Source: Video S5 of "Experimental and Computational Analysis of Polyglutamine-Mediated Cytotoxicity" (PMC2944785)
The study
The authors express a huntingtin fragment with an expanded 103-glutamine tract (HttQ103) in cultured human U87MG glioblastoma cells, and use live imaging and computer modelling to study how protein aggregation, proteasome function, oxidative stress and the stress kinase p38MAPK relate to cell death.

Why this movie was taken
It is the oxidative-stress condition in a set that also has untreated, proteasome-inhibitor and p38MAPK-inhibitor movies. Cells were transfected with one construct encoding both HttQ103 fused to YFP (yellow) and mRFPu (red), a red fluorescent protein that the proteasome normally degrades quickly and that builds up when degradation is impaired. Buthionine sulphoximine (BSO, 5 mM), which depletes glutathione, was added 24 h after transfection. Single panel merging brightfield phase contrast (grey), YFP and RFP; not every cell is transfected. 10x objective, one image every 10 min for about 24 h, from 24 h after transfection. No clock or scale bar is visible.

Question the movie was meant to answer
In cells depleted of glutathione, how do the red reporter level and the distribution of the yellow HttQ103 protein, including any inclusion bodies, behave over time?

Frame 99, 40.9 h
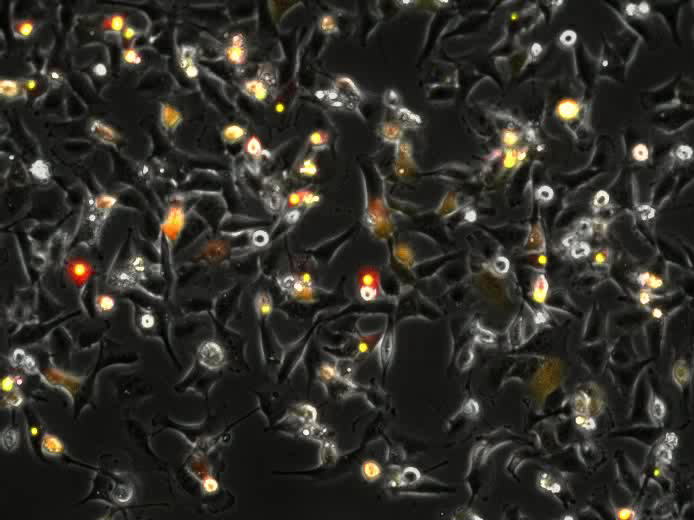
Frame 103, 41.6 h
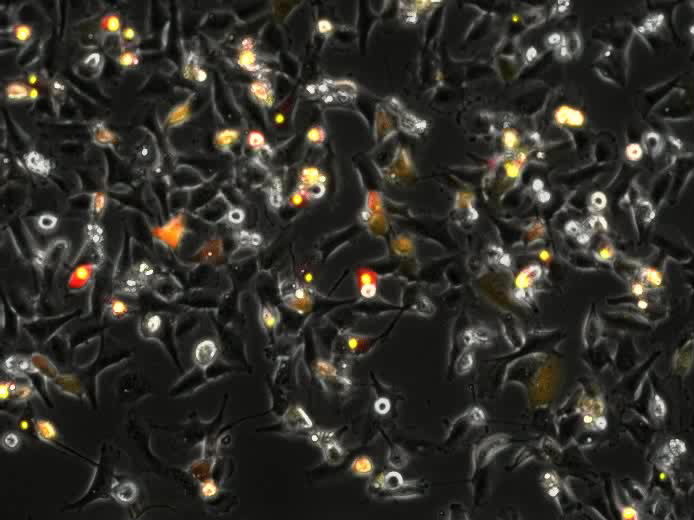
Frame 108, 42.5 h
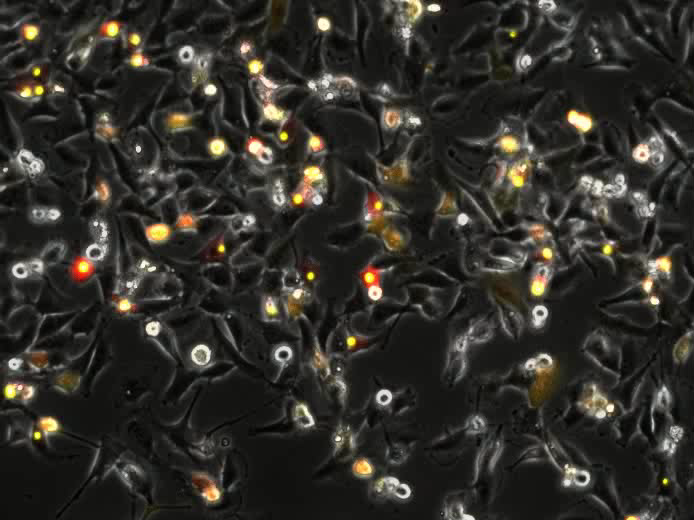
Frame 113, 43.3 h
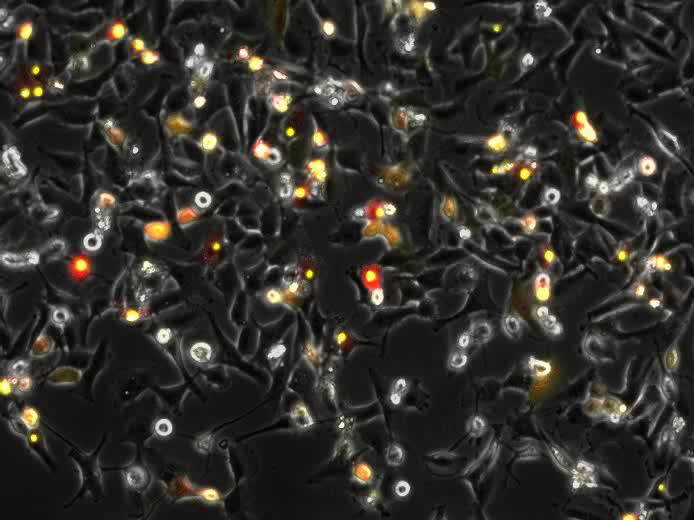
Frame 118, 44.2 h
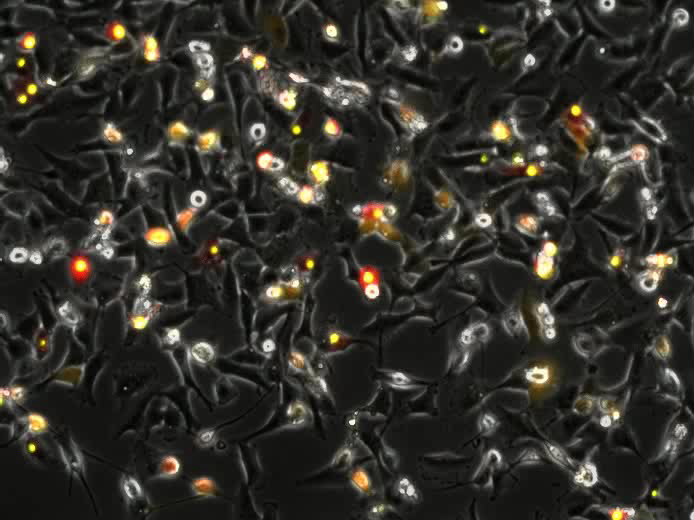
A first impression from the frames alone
Cells with abundant mRFPu still complete mitosis in under about an hour. Seen: a strongly mRFPu-positive cell goes from ball to pair in about 40 min, and a second expressing cell takes about 50 min, though its division is less certain. Established: leaving metaphase requires proteasomal destruction of securin and cyclin B, and proteasome inhibition arrests cells there. Inference: high mRFPu in these cells may not mean global proteasome failure. It could reflect strong expression, saturation of the pathway that recognises this reporter, or partial impairment that spares mitotic substrates. This limits what the reporter can be taken to mean.

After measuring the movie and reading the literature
One reporter-bright cell still divides on time
One cell glowing brightly with a protein meant to mark a blocked waste-disposal system still divided about as quickly as unmodified neighbours, so in that one cell the proteasome had probably not failed completely; why it was bright is untested.

The tests that would settle this cannot be run here: many dividing cells scored for YFP-normalised reporter, a mitotic substrate imaged in the same cells, and a graded inhibitor series. What follows rests on two dividing cells, one of them clearly reporter-bright.

The red reporter builds up when the proteasome fails, and a fully blocked cell should not pass from metaphase to anaphase. Both listed cells go from ball to pair. Video S6 is the same field in fluorescence alone. The upper-right cell rounds by frame 98, is two near-equal lobes at 102, 40 minutes later, and yields two separate, re-spread cells. The lower-right cell takes 50 minutes, but looks irregular, appears merged in phase at the end, and is not followed to flat daughters. About 13 of 22 ring candidates in the same movie, nearly all untransfected, also split, mostly in 40-70 minutes (read by eye).

Only the first cell was clearly rich in mRFPu. Its total is at the 92nd percentile, and its YFP, from the same transcript, at the 93rd. That favours strong expression. Against it, its red-to-yellow ratio stayed above the median throughout (0.73-0.93 against about 0.54), so mild impairment or reporter saturation remains open. The ratio also fell before division; a neighbour leaving the segmented area may explain that, or the cell may have recovered. The second cell was about average before rounding (44th-61st percentile) and ranked higher only when rounded. Cells with ratios above 4 carry inclusions; I saw none divide but did not track them all.

In the proteasome-inhibitor movie 0 of 22 ring candidates clearly divide, which agrees with real inhibition stopping division, but toxicity would do the same.

So for one cell it is reasonable that bright mRFPu did not mean global proteasome failure. Why it was bright is untested, and nothing is shown for reporter-bright cells as a group. The idea is not new: the source paper says polyQ expression alone cannot fully inhibit proteasomes, though Figs 2 and 3 do not normalise mRFPu to YFP. Rujano and colleagues timed mitosis in polyQ huntingtin cells, found it normal, and saw one daughter inherit the aggresome. What is left as new is one dividing cell with a proteasome reporter.

In that pair one sister showed an inclusion ten minutes after cleavage and the other none for over six hours. The second pair showed none in its remaining 70 minutes. One case is compatible with chance.

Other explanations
1. Not a division (fragments, overlap): cell 1 about 3%; cell 2 about 15% (irregular at frames 133-135, merged in phase at 139-140, no re-spreading seen).
2. Partial impairment that spares mitotic substrates: about 35% as a contributor; supported by the above-median ratio.
3. Saturation of the mRFPu degron pathway: about 30% as a contributor; untested.
4. Proteasome function recovered before mitosis: about 10%; the ratio fell from 0.93 to 0.74 over roughly 2 h beforehand, but a neighbour left the segmented region then.
5. Mitosis slows with normalised mRFPu: untested; n=1 bright cell. I saw none of the cells with ratio above 4 divide, but did not track them exhaustively. If they never do, reporter level and division capacity may be linked after all; survivorship is not excluded.
6. In the inhibitor movies, divisions are absent through toxicity or G2 arrest: likely, so they give only a coarse calibration. (Contributors 2 and 3 may coexist with expression.)

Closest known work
Nearest opened paper: PMC1750924 (Rujano 2006). Cells with diffuse polyQ huntingtin or an aggresome complete mitosis with normal timing (O23 40 vs 45 min; HEK293 65 vs 70 min); scattered inclusions delay it (550 min); one daughter inherits the aggresome; inclusion-free daughters often form one de novo. What is left as new: one dividing cell that also carries a proteasome reporter, under BSO, and an inclusion seen in one sister within 10 min of cleavage.
PMC2662425 (opened for keyword passages only; abstract): GFPu does not accumulate in R6/2 neurons; non-dividing cells.
PMC4911547 (abstract only): polyQ androgen receptor inhibits APC/C-Cdh1 although overall UPS activity is preserved.
PMC3462393, PMC2106366 (openings only): reviews calling proteasome impairment in HD contradictory.
From memory, unchecked: Bence 2001 linked high GFPu in polyQ cells to G2/M accumulation, which would run against any general claim.

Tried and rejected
No stage jumps at frames 91-140 and no repeated frames. Ring-lifetime histograms mixed dead cells, overlaps and edges and were not used. A loose split detector gave 154 mostly false events; the strict one found cell 1 but missed cell 2, so no division rate is claimed. Automatic tracking of cell 2 in a check jumped to a neighbour after frame 126; those rows were discarded. Ratios of rounded cell 1 (0.38-0.43 at frames 98-100) were rejected because about 22% of its pixels saturate in red.

